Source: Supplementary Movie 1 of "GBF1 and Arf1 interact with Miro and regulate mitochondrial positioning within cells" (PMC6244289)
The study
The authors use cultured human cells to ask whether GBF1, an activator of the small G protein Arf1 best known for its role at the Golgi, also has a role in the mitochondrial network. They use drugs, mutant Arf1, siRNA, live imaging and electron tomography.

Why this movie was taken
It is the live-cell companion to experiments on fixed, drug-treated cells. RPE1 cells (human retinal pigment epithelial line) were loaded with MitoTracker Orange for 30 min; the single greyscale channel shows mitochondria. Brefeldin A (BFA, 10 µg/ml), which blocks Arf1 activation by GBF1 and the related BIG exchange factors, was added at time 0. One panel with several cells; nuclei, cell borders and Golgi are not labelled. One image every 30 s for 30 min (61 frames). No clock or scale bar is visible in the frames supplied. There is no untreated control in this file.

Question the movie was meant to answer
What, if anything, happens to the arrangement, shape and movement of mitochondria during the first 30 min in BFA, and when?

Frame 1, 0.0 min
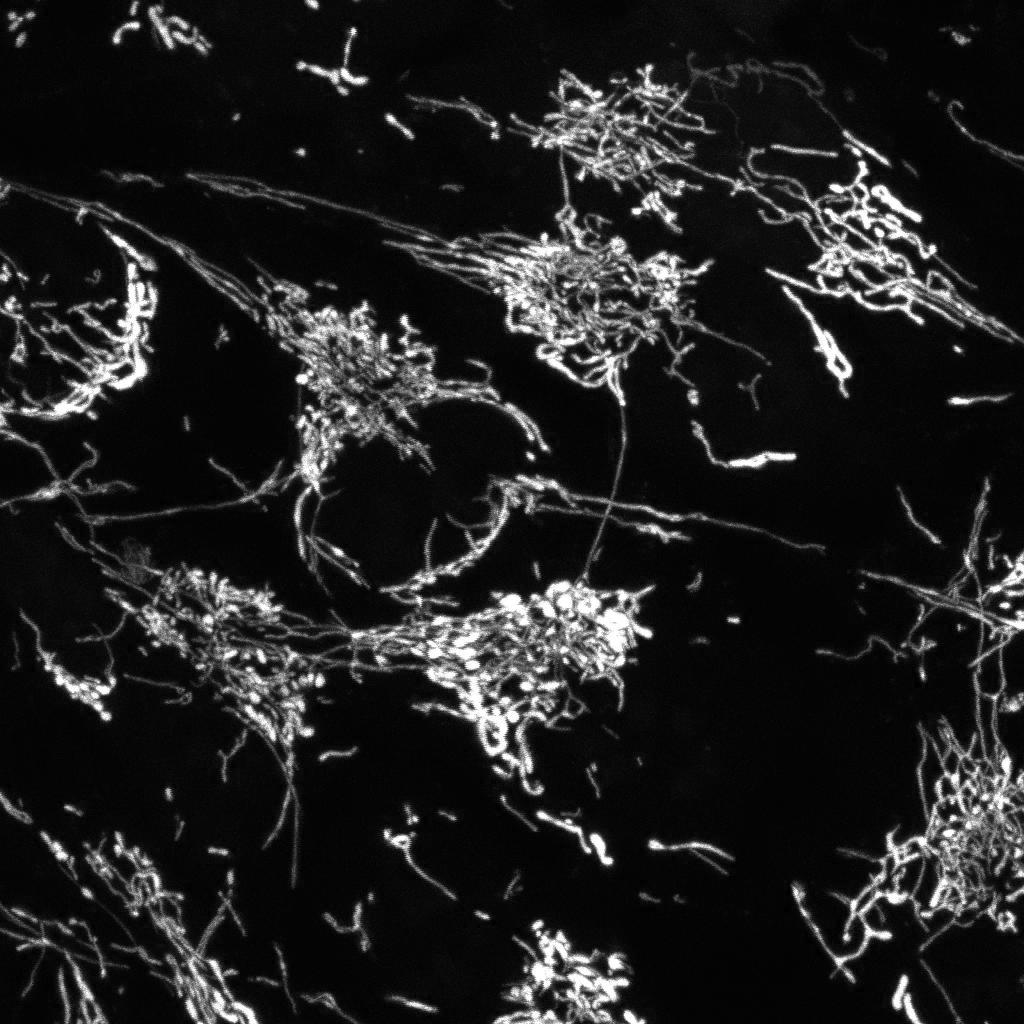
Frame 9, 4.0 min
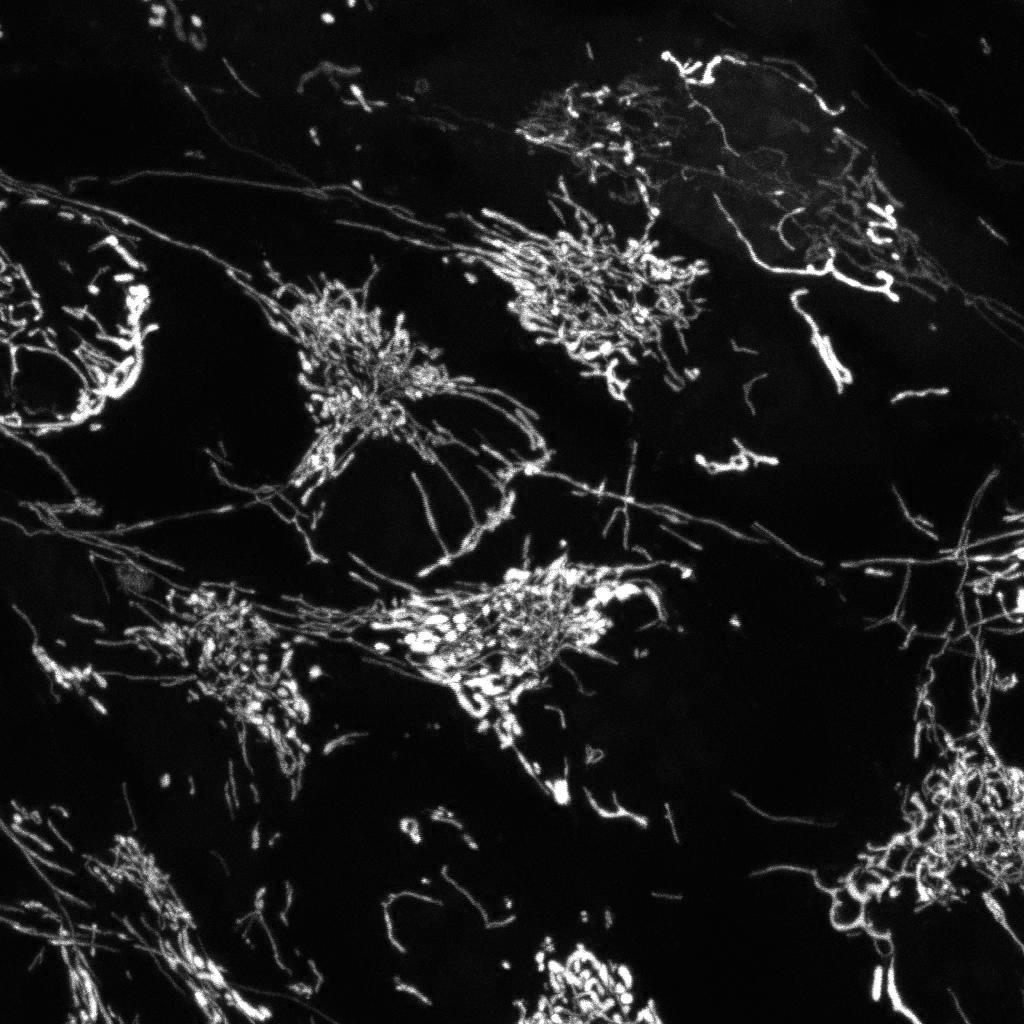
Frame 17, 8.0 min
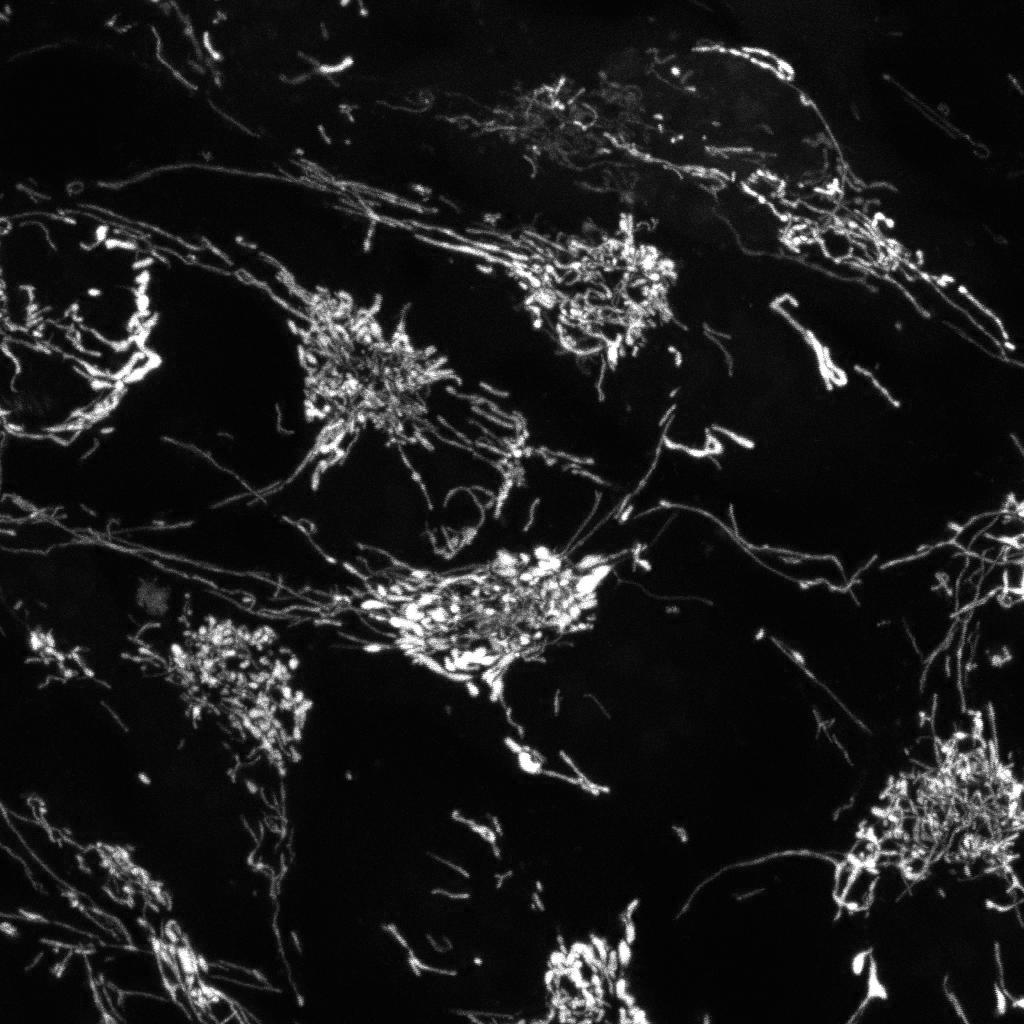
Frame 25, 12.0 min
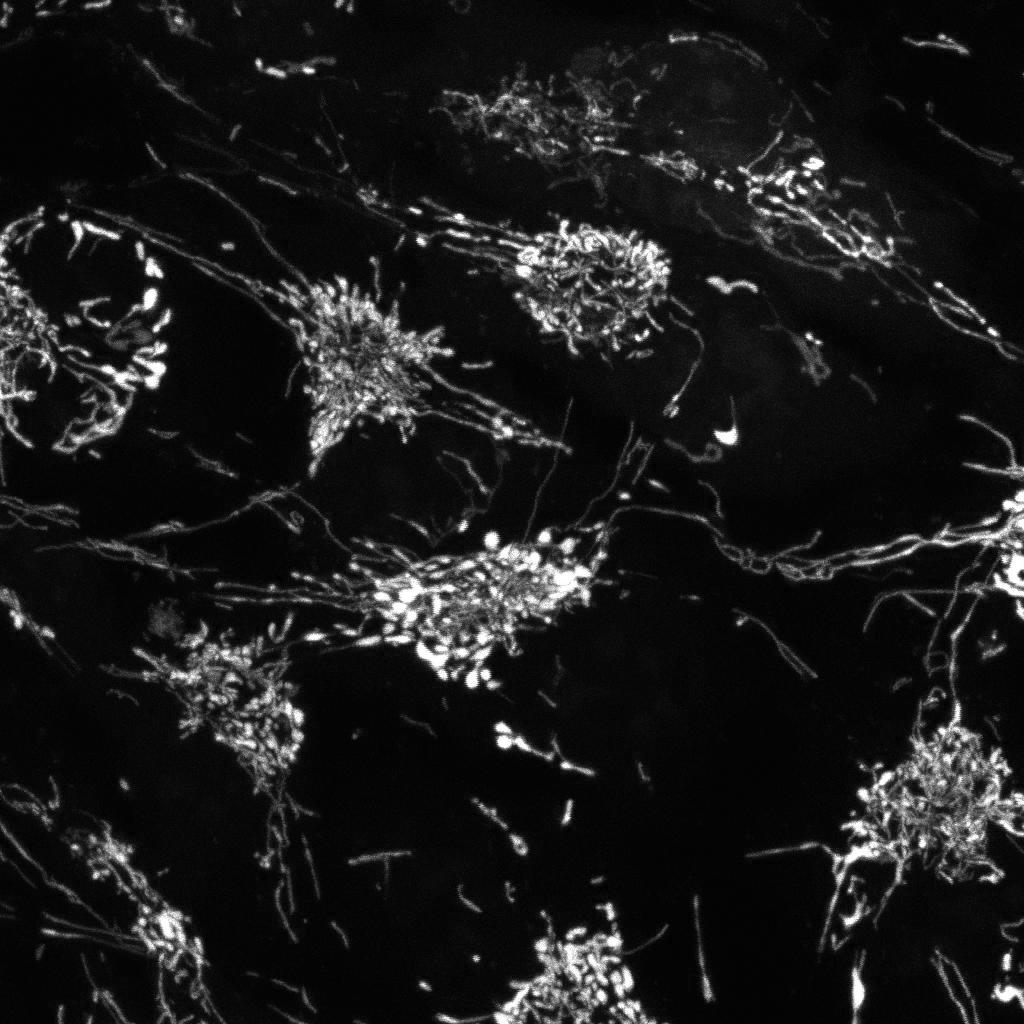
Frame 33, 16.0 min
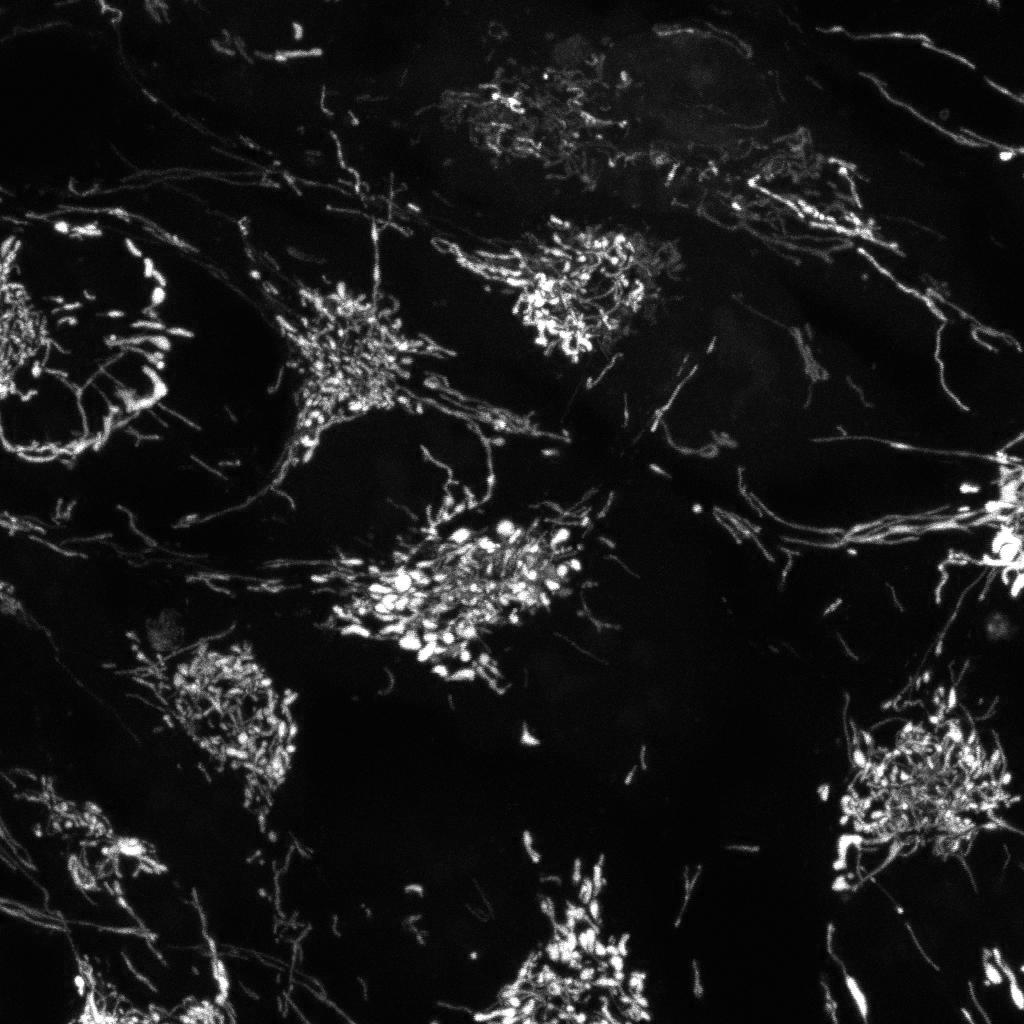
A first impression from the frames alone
Two halves of one cell's network depolarise differently, with dye trading between mitochondria and cytoplasm. Frames: one side of the nucleus dims from about 1 min and stays dim, while the far side drops, refills and drops again several times (bright at 3, 6-6.5 and 9-10 min, dim at 4-5 and 12.5-14.5 min). Haze in cytoplasm and nucleus rises when mitochondria empty. Inference: both halves sit in one cytoplasm, so a purely cell-wide trigger would need to meet halves of different robustness. Dye expelled by the failing half may also be recaptured by the half that still holds potential, so brightness gained in one place need not mean higher potential there.

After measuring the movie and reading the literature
Half a cell's mitochondria flicker, staining its cytoplasm
In one of the roughly seven cells examined, mitochondria on one side of the nucleus faded steadily while most of those on the other side dimmed and refilled together, and in 8 of 9 large steps the nuclear dye haze moved the opposite way.

What could not be tested comes first: there is one affected cell, no unsegmented vehicle movie, and no light-dose series or potential-independent marker. Cause is open.

The upper-right cell has two mitochondrial groups flanking one nucleus. The left fades smoothly from the first frames, tubule by tubule, to under a quarter by 5.5 min. The right holds for 1.5 min, loses 44% in one 30 s interval, then regains and loses signal repeatedly.

The haze is the informative part. It doubles in the nucleus by 5 min. In 8 of 9 large right-group steps it moves the opposite way within the same interval (r = -0.86 over all intervals, -0.73 without those steps), and an independent cytoplasmic site gives r = -0.84, with 7 of 9 steps clearly opposite. A patch just outside the cell shows nothing, and 0 of 6 other cell boxes share the steps. Glare would have the wrong sign. So dye moves between right-group mitochondria and the cytoplasm; that this reflects membrane potential is a strong inference for a cationic dye, not a measurement.

Several results cut against the first reading. Left-group losses have no significant haze partner, so "dye trading" is shown for one group only and the left loss may be partly bleaching or leakage. Haze summed over the cell accounts for about 40-70% of three steps and has the wrong sign in two drops; total signal falls by over a third. Recapture by the other half is not supported: it rises in 2 of 6 right-group drops, and little. A thin group over the nucleus rises in 6 of 6, but also in 2 of 3 regains, and does not track haze. "Half" is approximate, because a right-hand tubule stays bright and a refill reaches towards the left.

The likeliest account is flickering in an electrically linked sub-network, possibly provoked by exciting a photosensitising dye. The nearest paper opened, PMC4244163, already reports light-induced flicker domains with efflux, re-uptake and suggested uptake by neighbours; PMC3981180 shows potential drops spreading through contiguous mitochondria. What remains is one RPE1 example with two differing groups and mirrored haze. BFA is not excluded.

The source passages and figures opened use this experiment only for condensation. A caution, for this cell: MitoTracker Orange brightness was mobile, so a thresholded mitochondrial area could change without mitochondria moving. Whether that affects the paper's fixed-cell data is untested. The useful test is DMSO against BFA at two light doses, unsegmented, with a matrix marker and cyclosporin A.

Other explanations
1. Focus or drift (about 5%): haze and mitochondria move oppositely inside one cell; 0 of 6 other boxes step along.
2. Two overlapping cells (about 7%): haze fills one outline around one nucleus and both groups. No border label, so not excluded.
3. Photobleaching or dye leak: cannot give refills, but may explain much of the left group's loss, since that loss has no significant haze partner. Field mean falls 32.8 to 21.6, median rises 8 to 11.
4. BFA through Arf1/GBF1 as main trigger (about 15-20%): all cells share the bath and 0 of 6 other boxes show the coupled steps, but cells may differ in sensitivity; no control.
5. Plasma-membrane depolarisation or de-quenching (about 5%): should affect both groups together; left-right r = 0.06.
6. Glare as the haze: would rise with mitochondrial brightness; the opposite is measured.

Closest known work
Nearest: PMC4244163 (opened). TMRM-stained myotubes: illumination induces reversible flickering in multi-mitochondrion domains with dye efflux and re-uptake, and the authors suggest dye from a depolarising domain is taken up by a nearby hyperpolarising one. Same: domains, reversibility, dye trading. Differs: myotubes, TMRM, 2 s frames, no BFA, domains near 6 um2, nuclear signal slowly falling.
PMC3981180 (opened): potential drops spread through contiguous mitochondria; 66% of flashes have adjacent hyperpolarisation, explained by electrical coupling.
PMC4967731 (opened): flickers used to outline electrically continuous mitochondria.
PMC3587568 (opened): cytosolic TMRM oscillations and waves in neurons, ascribed to quenched/unquenched dye.
PMC11853634 (opened): red dyes including CMXRos cause phototoxic mitochondrial shape change.
Left as new: one RPE1 cell in which most of one perinuclear group steps with mirrored nuclear and cytoplasmic haze in MitoTracker Orange, while the other group declines without steps. No match in the searches run for BFA or CMTMRos retention.

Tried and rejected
Raw ROI sums for left-group gain: haze spills into the ROI, so an opening-subtracted signal was used. Dye conservation: not met, wrong sign at 2 large drops. Left-to-haze transfer: not significant. Direct left-right exchange: r = 0.06. Mitochondria-haze coupling in other cells: 0 of 6, one box contaminated. S3 f2-8 one-sided fading as a repeat: rejected as refocusing because new structures appear over the nucleus. First arc ROI noisy, replaced in a check. A check failed on a script error.

